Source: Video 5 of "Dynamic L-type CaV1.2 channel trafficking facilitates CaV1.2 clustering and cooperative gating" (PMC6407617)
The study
The authors express fluorescently tagged CaV1.2 channels in tsA-201 cells (an SV40-transformed human embryonic kidney line without functional CaV1.2 of its own) and use live spinning-disk confocal and TIRF imaging to study where the channels are inside the cell and at its surface, and how this relates to channel function.

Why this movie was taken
It is part of the basic description of the intracellular CaV1.2 signal, here filmed together with a marker of the endoplasmic reticulum (ER). Cells express CaV1.2 fused to tag-RFP (red), with accessory channel subunits, and the general ER marker Sec61β-GFP (green). No drug treatment is stated for this movie. Three panels: left, CaV1.2; centre, ER; right, merge. It is a 4D confocal recording (z steps of 0.5 µm over time) made at room temperature; the two colours were imaged sequentially. The clock printed in the merge panel runs from 5 to 425 s in the usable frames. Scale bar 10 µm.

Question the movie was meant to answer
How does the CaV1.2 signal behave over time, and how does it relate in position and movement to the ER?

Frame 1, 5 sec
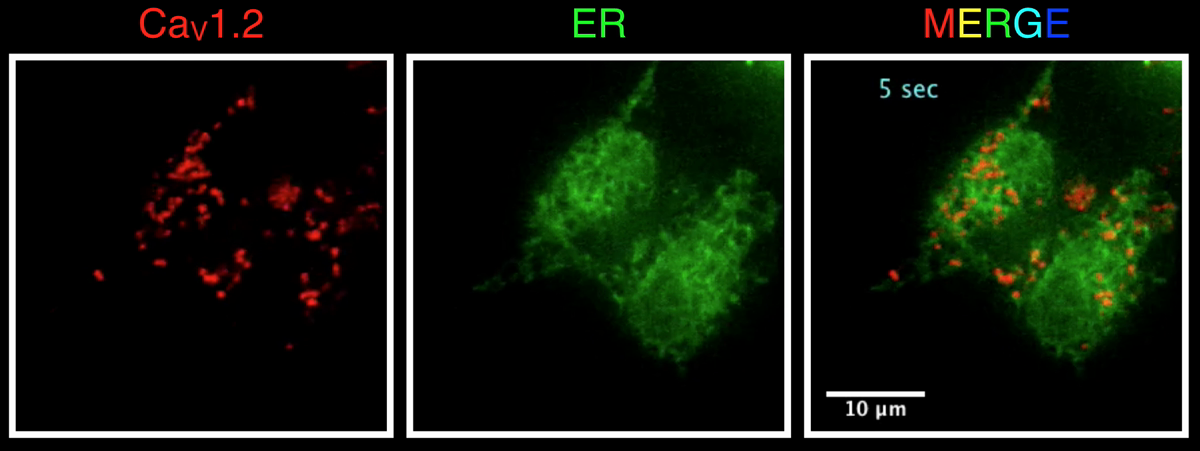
These tsA-201 cells are making a calcium channel they normally lack, so the tagged CaV1.2 shows how a cell handles a large membrane protein between synthesis and the surface. In general, the pore-forming subunit is inserted into the ER membrane, assembles with its accessory subunits, and passes through the Golgi to the plasma membrane, where depolarisation opens it to calcium. Surface channels can then be endocytosed and recycled or degraded. Sec61β-GFP, a translocon subunit, outlines the ER, and the movie asks whether the intracellular channel pool belongs to that network or moves independently of it.

At 5 s, the ER of two neighbouring cells forms a fine mesh, dense around and over the nuclei and reaching into thin processes. CaV1.2 does not copy this mesh. It is concentrated in puncta and short chains or clumps, many in the cytoplasm beside the nucleus and a few out in the processes. The puncta lie among ER tubules with little obvious blending of the two signals, while one loose cluster sits where Sec61β is sparse, perhaps in another cell. They could be endosomes, lysosomes, secretory carriers or specialised ER domains; proximity alone cannot decide, and motion is not yet known.

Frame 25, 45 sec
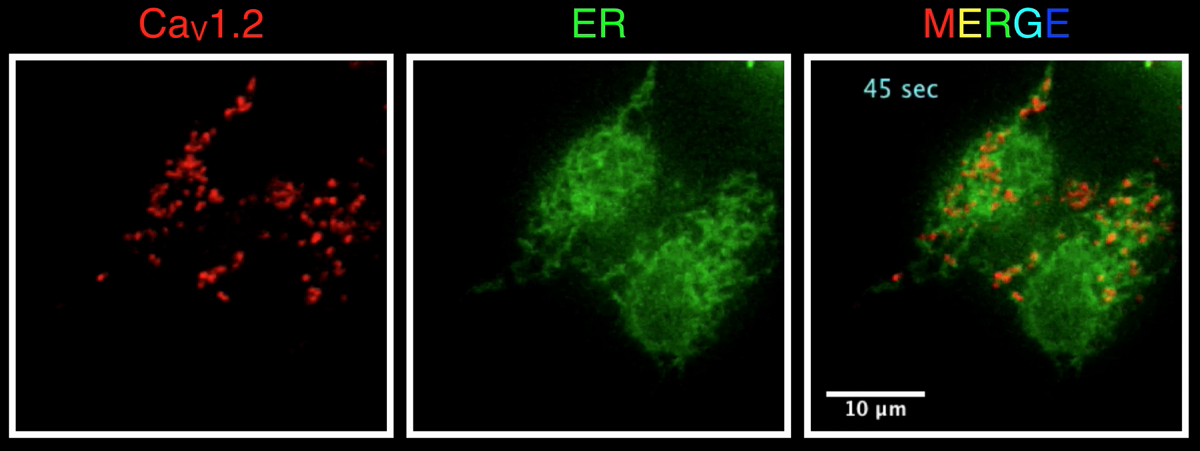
The CaV1.2-bearing structures behave like discrete, mobile compartments, but most movement is local. In the ER-rich flank of the lower cell, the puncta change their spacing and grouping from one time point to the next, and by 45 s more separate spots are scattered among the tubules. Beside the upper nucleus, the clusters rearrange internally but stay in place, as does the loose cluster in the Sec61β-poor area. In the upper process, an elongated spot sharpens about 1 µm farther out by 10 s and then largely holds position, suggesting a brief run followed by a pause, although it could have risen into focus.

The ER keeps its overall layout while peripheral tubules and loops reshape. Short runs and pauses would fit vesicles on microtubules, probably slowed at room temperature. Yet ER tubules also ride microtubules, so motion alone does not exclude attachment to the ER, and sequential colour imaging can offset fast-moving spots from the tubules they touch.

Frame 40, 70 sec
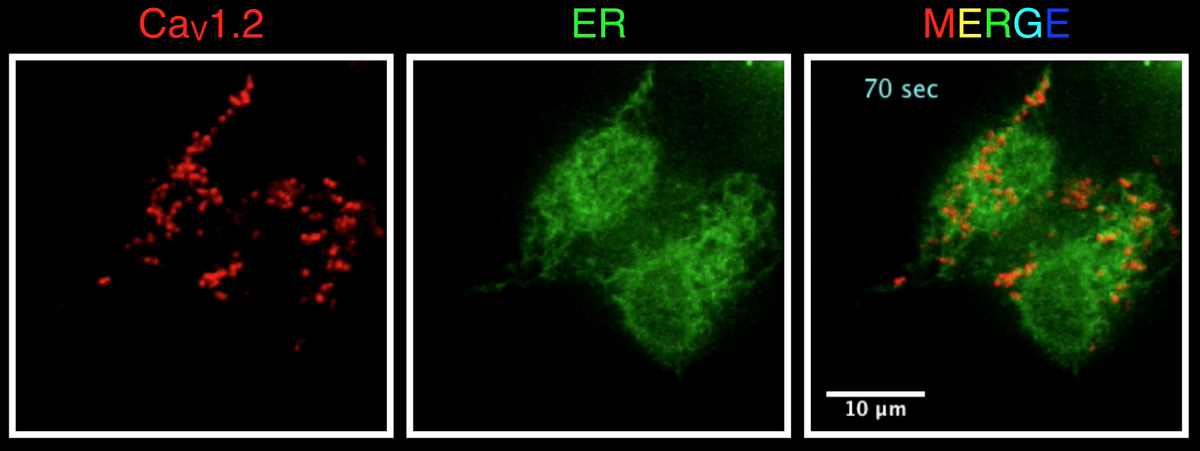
CaV1.2 carriers are now being strung along the upper process, probably because its narrow bundle of microtubules offers them few alternative tracks. At 45 s a gap separated the outer cluster from the channel-rich region beside the nucleus. Small puncta appear in it from about 50 s, and by 70 s they form a beaded row, while the outer cluster compacts and rearranges but barely advances. Individual spots cannot be followed securely between time points, so the row does not show whether traffic runs outward or inward.

Beside the lower nucleus, two clumps join by 50 s into a chain that persists, which could be docking, fusion or simple crowding. A faint spot near that cell's lower pole brightens almost in place, more like a rise into focus than a run.

Sec61β still marks a continuous strand in the process, without matching beads, and the flank network coarsens without adopting the puncta's pattern. This favours separate compartments sharing space with the ER, though contacts or specialised ER domains remain possible.

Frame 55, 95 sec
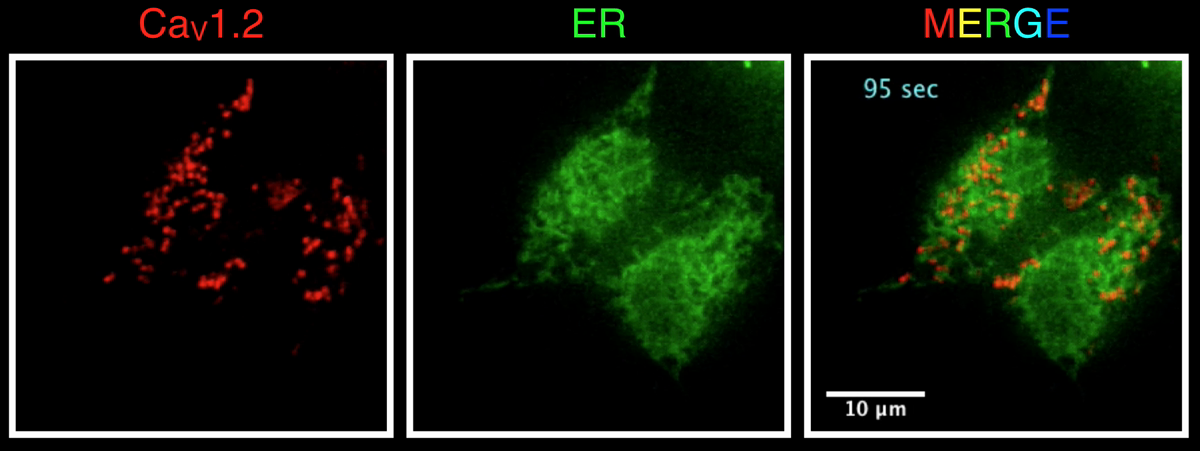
CaV1.2 compartments keep meeting and separating while their overall distribution hardly changes. Beside the lower nucleus, the chain is still joined at 75 s, parts into two groups by 80 s, nearly touches again at 85 s, and is loosely divided at 95 s. The reversible join argues for crowding or transient docking over fusion.

In the upper process, the beaded row holds until about 85 s, then its spacing changes within 5 to 10 s. Beads draw close to the outer cluster at 90 s, and by 95 s the remaining ones are spread more widely, some off the former line. Long pauses broken by short moves would fit intermittent motor engagement, though movement in depth could contribute. Neither net export nor net return is evident.

Along the upper nucleus, puncta regroup into short rows and then an arc. Sec61β shows the ER at the base of the process broadening and a small loop at the lower cell's pole, with no matching rearrangement of puncta. This again favours separate compartments, without excluding ER contacts.

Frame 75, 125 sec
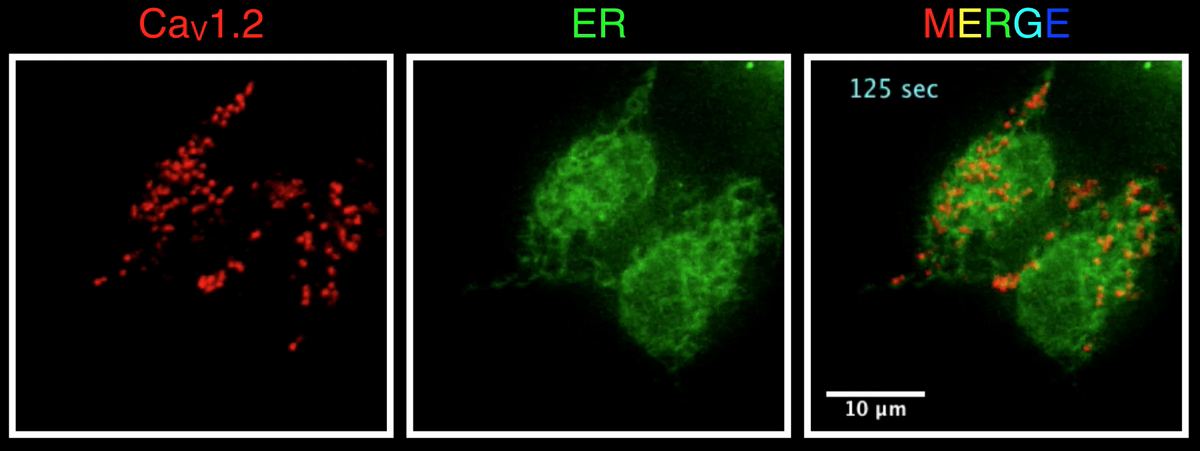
CaV1.2 compartments split, regroup and make short runs without leaving their neighbourhoods. In the lower cell's flank, a compact row of puncta divides by 105 s, and by 115 to 125 s its members lie in two separate columns. Such quick separation supports the view that these clumps are crowded compartments, not fused ones. In the thin process on the upper cell's lower side, the outermost punctum advances about 1 µm by 105 to 110 s and then mostly pauses. In the upper process, the outer cluster contracts around the tip, and at 125 s it is still compact, with two or three separate beads trailing toward the cell body. Whether those beads arrived from the cell body or were left behind remains unclear.

Two spots, one between the cells and one near the lower pole, brighten almost in place, probably through movement in depth or local accumulation.

Sec61β shows the ER outlining the nuclei more clearly, perhaps partly a focal change, and its strand in the lower-side process becomes patchier. The ER does not split as the flank puncta do, so their movements are at least partly independent; tethering to individual tubules remains possible.

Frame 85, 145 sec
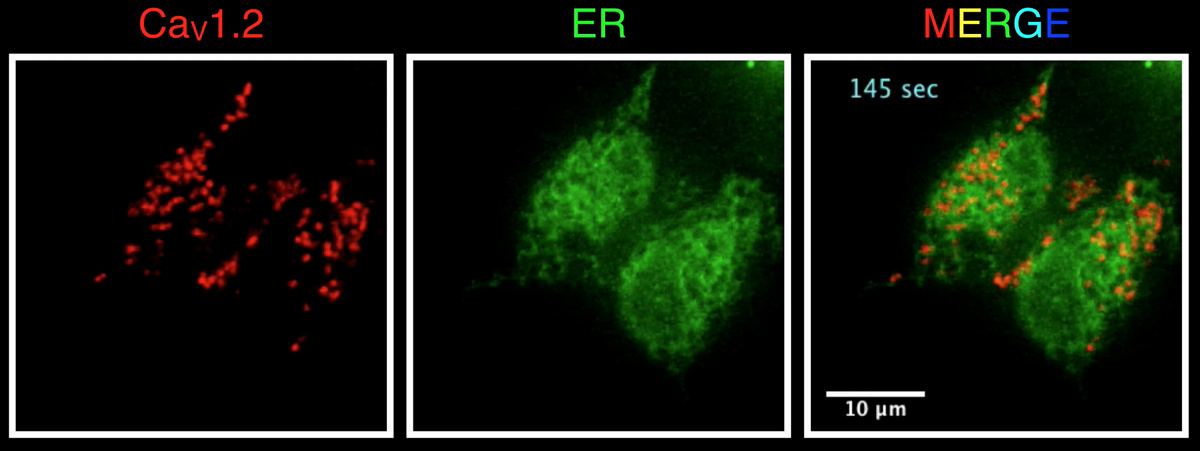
CaV1.2 compartments keep switching between clumps and files without leaving their regions, as expected if they engage tracks intermittently. In the upper process, the tip cluster and its trailing beads open into a string at 130 s, the inner beads bunch by 135 s and stay grouped at 140 s, then line up nearly in single file by 145 s, while the outermost spot barely moves. The bundle therefore reorganises without clear net transport. Beside the lower nucleus, the two clumps almost close their gap by 140 s and form a slanting chain by 145 s. Having parted before, they are probably docking or crowding again.

In the lower cell's flank, the two-column arrangement loosens from 130 s: spots at the inner column's lower end separate, while others gather in a dense patch near the outer edge by 145 s. Local movement probably drives this, though some spots may have entered focus.

Sec61β shows the peripheral ER mesh blurring and a curved line over the lower nucleus, possibly a nuclear-envelope fold or a focal change. The ER forms no matching files or patch, again favouring separate compartments without excluding contacts.

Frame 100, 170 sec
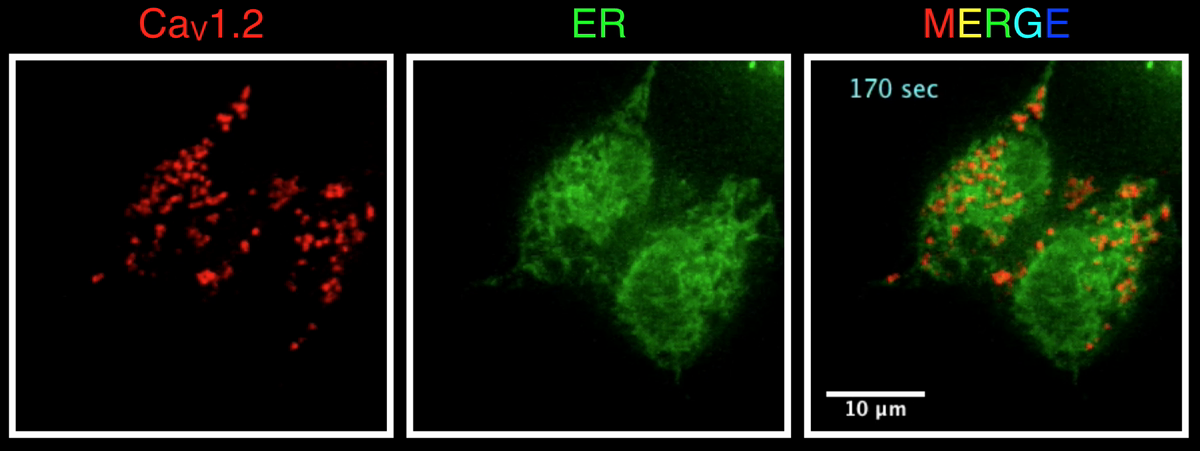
CaV1.2 compartments in the lower cell's flank redistribute quickly and then regroup elsewhere within it, so the channel pool is shuffled without being exported. The dense patch near the outer edge has loosened by 150 s and broken up by 155 s. Puncta then line up in a short row across the mid-flank around 155 to 160 s, and a compact cluster forms at the flank's upper end by 165 to 170 s. Dispersal within about 10 s suggests that the patch was crowding, not fusion.

In the upper process, the single file collapses into tight groups by 150 to 155 s and then mostly stalls, again without net advance. Beside the lower nucleus, the chain separates by 155 to 160 s, leaving one compact clump and a dimmer remnant. The elongated spot between the cells resolves into two by 165 s, through fission or separation of docked neighbours. A second spot appears near the lower pole at 165 s; a run or a rise into focus could explain it.

Sec61β shows the ER mesh and nuclear outlines sharpening, probably partly through focus. Small rounded gaps open in the upper cell's ER beside its nucleus at about 155 to 165 s and fill again by 170 to 175 s. The ER forms no clusters matching the puncta, which again favours separate compartments.

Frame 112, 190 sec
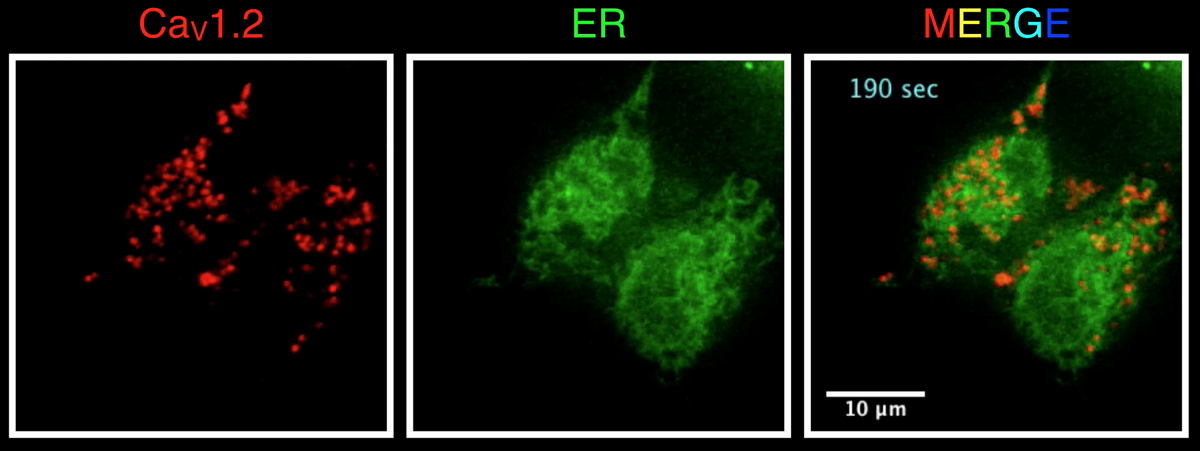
CaV1.2 compartments in the lower cell's flank disperse again, which supports reading their clumps as temporary gatherings. The compact cluster at the flank's lower end opens into a column by about 175 s, dims by 180 to 185 s, and is a file of distinct spots at 190 s. The cluster at the upper end loosens more slowly.

In the upper process, the two groups nearly join by 180 to 185 s and part again by 190 s, while one inner spot separates and the tip spot stays nearly put. In the lower-side process, the outermost punctum shifts outward by about 0.7 µm, nearly all of it within the 5 s to 175 s, and then pauses, probably a short motor-driven run.

The pair between the cells fades as a beaded trail becomes clearer toward the clump beside the lower nucleus. Transfer along a shared track is possible, but so is movement in depth.

Sec61β shows peripheral ER loops opening at the lower cell's pole and upper flank, without matching channel patterns; ER contacts remain possible.

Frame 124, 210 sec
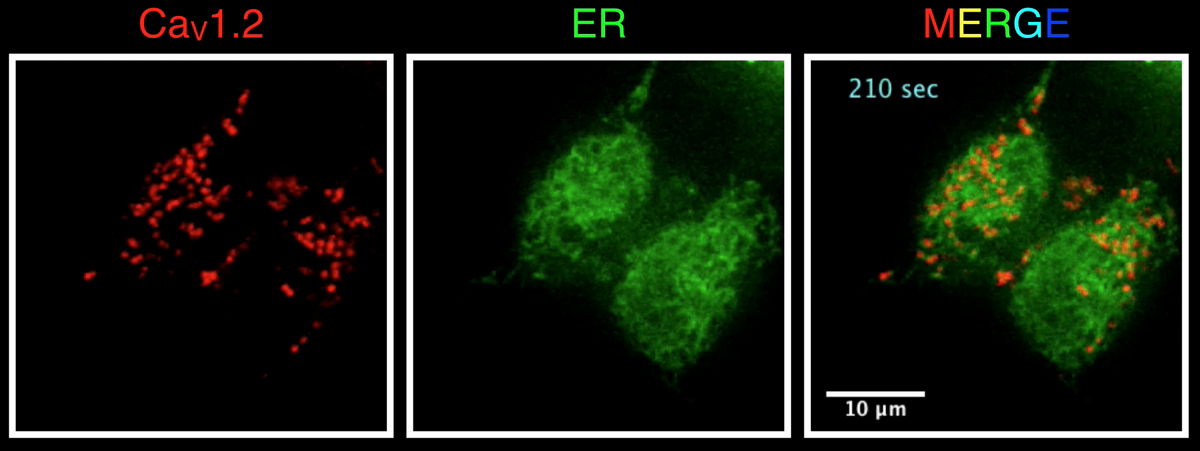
CaV1.2 compartments at the tip of the upper process withdraw toward the cell body, the clearest net movement there so far. The leading end edges out by about 0.5 µm at 195 s, holds to 200 s, and then falls back about 1 µm by 210 s. The outer cluster thins into single file by 200 to 205 s and has shrunk to a few spots at 210 s, while beads from the cell body almost bridge to the inner group and the gap then reopens. Sec61β thins at the base of the process at the same time, so minus-end motors could pull the compartments in, or the process itself could be narrowing around them.

In the lower cell's flank, local shuffling continues: the upper-end cluster shrinks, spots from the outer edge spread into a short row by 200 s, and by 210 s puncta crowd together in the mid-flank. Between 205 and 210 s, the slanting file between the cells shifts about 1 µm toward the clump beside the lower nucleus. This modestly strengthens the case for transfer along a shared track, though no arrival is seen.

Sec61β also shows mesh across both nuclei where their outlines had been clearer, probably a change in focal plane that makes some CaV1.2 gains and losses uncertain. The ER still forms no matching clusters.

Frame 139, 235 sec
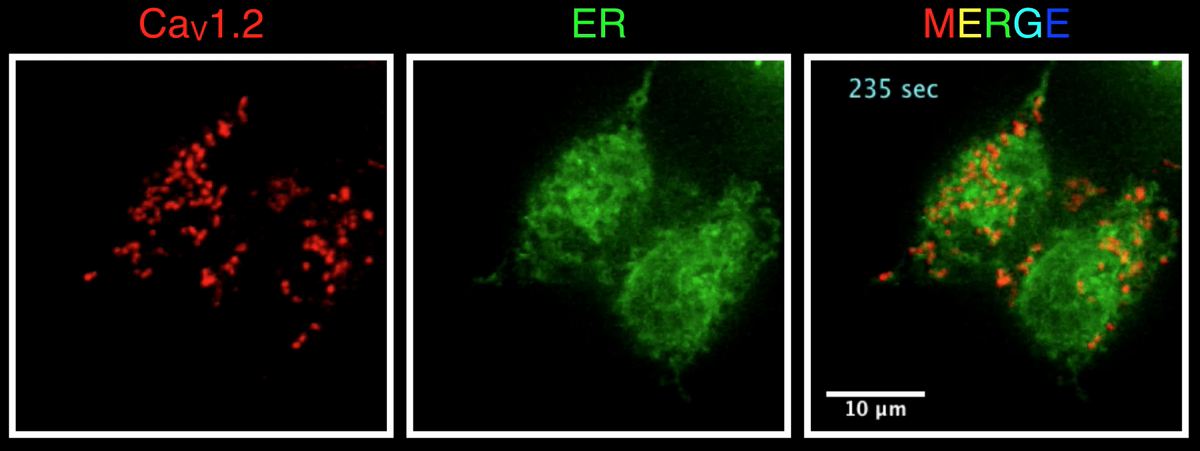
CaV1.2 compartments at the tip of the upper process complete their retreat and then stop: the leading end comes in a further 0.6 µm by 215 s and stays within a few tenths of a micrometre of that place to 235 s. The inner group spreads and compacts beside the cell body as beads fill the gap there. A short retrograde move followed by a long pause fits intermittent motor engagement, though a change in the process itself could also carry the spots in.

In the lower cell's flank, the mid-flank crowd opens into a bowed file by 215 s, then regroups by 225 to 235 s as a clump toward the nucleus with looser spots below. This supports temporary crowding over fusion.

The slanting file between the cells persists through 235 s, with a distinct bead at its far end, so the transfer I suggested toward the clump beside the lower nucleus remains unproven. That clump instead loosens, gaining a nearby spot at 215 to 220 s and a dim tail by 230 to 235 s.

Sec61β shows a small ER loop opening in the upper process and a tubule reaching farther from the lower pole by 235 s. CaV1.2 forms no matching loop or extension, favouring separate compartments without excluding contacts.

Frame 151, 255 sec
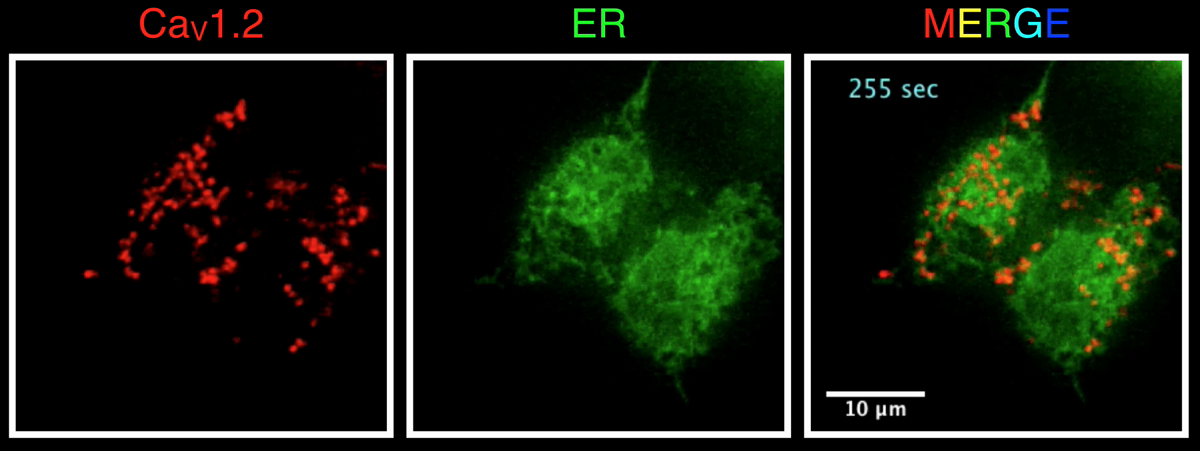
CaV1.2 compartments in the upper process converge from both sides. The outer cluster starts moving outward after 240 s and gains about 1 µm by 255 s, while the tip spot comes in by roughly half a micrometre, so the two meet at 255 s. The bead behind stays put and a gap reopens. Opposite movements within one narrow process fit plus- and minus-end motors acting on neighbouring compartments, which then crowd where they meet; nothing is seen leaving.

Beside the lower nucleus, the clump and slanting file join around 245 s and begin to separate by 255 s. The far bead dims at 240 s and returns in place, more like a change in depth than transfer. In the flank, the upper-end clump loosens and puncta below form a diagonal band.

Sec61β shows the ER loop in the upper process narrowing as the cluster arrives. Shared tracks or contact could link the two, as could coincidence or focus; elsewhere the ER does not mirror the puncta.

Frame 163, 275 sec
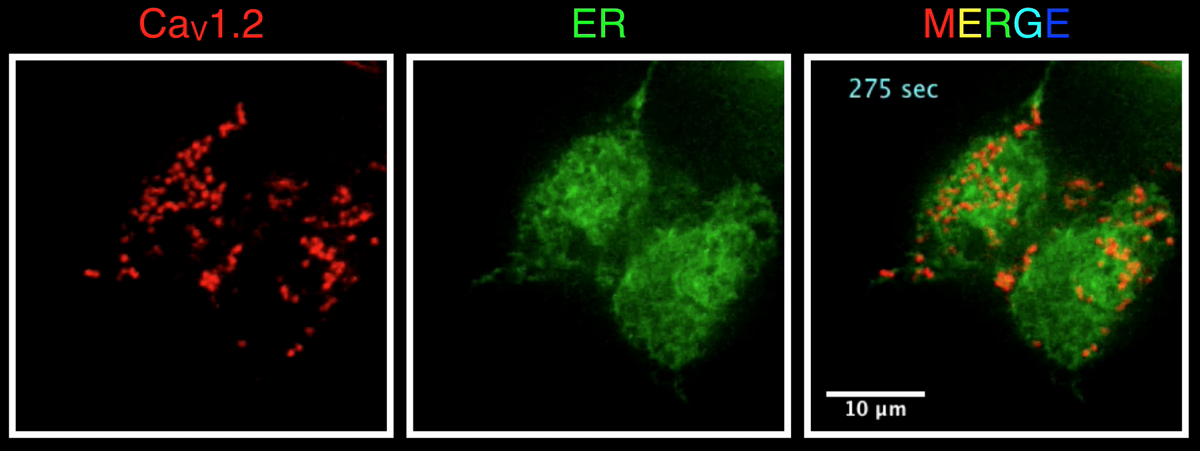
CaV1.2 compartments in the upper process stay piled up where the cluster met the tip spot, probably because they have lost motor engagement. The outer cluster opens from a compact group into a short file leading to that spot by 275 s, but the pile as a whole slips about 0.4 µm toward the cell body, and nothing visibly leaves.

At the base of the lower-side process, the column of puncta reshapes within seconds into a row, then stalls with small regroupings, while the outermost punctum holds position. Beside the lower nucleus, the slanting file and compact clump stay close without clearly merging, so transfer remains unproven. Over that nucleus, neighbouring spots join into a chain by 260 s and a bent clump by 275 s. In the flank, puncta pack into a dense mid-flank patch by 265 s, again most simply crowding.

Sec61β shows a curved line over the lower nucleus and a clearer ER strand in the lower-side process, perhaps partly through focus. Neither copies the channel rearrangements, so independence still fits best, with ER contacts possible.

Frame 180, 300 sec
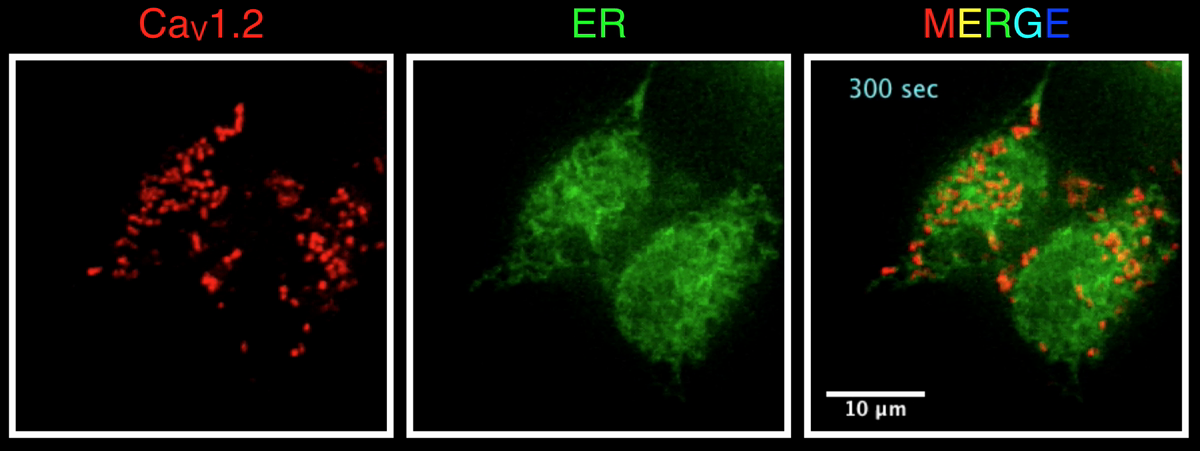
CaV1.2 compartments in the upper process remain stalled, and their pile-up rearranges without moving on. By 285 to 290 s the tip group draws into a compact cluster, clearly apart from the group behind. By 295 to 300 s it lengthens again and the gap narrows without quite closing, with no net advance. This fits a reversible queue, probably compartments losing and regaining motor engagement.

Beside the lower nucleus, the slanting file and the clump nearly bridge at 285 s, then separate by 300 s as the clump shrinks. That again favours docking over fusion, and transfer remains unproven. The dense mid-flank patch also loosens into distinct spots at 300 s. The spots near the lower pole dim slightly at 285 s and recover by 290 s, probably through a change in depth.

Between the cells, a faint elongated spot becomes a clearer rod as a Sec61β strand brightens beside it at the upper cell's edge. ER contact is possible there, as is a shared rise into focus. Elsewhere the ER mesh still does not copy the puncta.

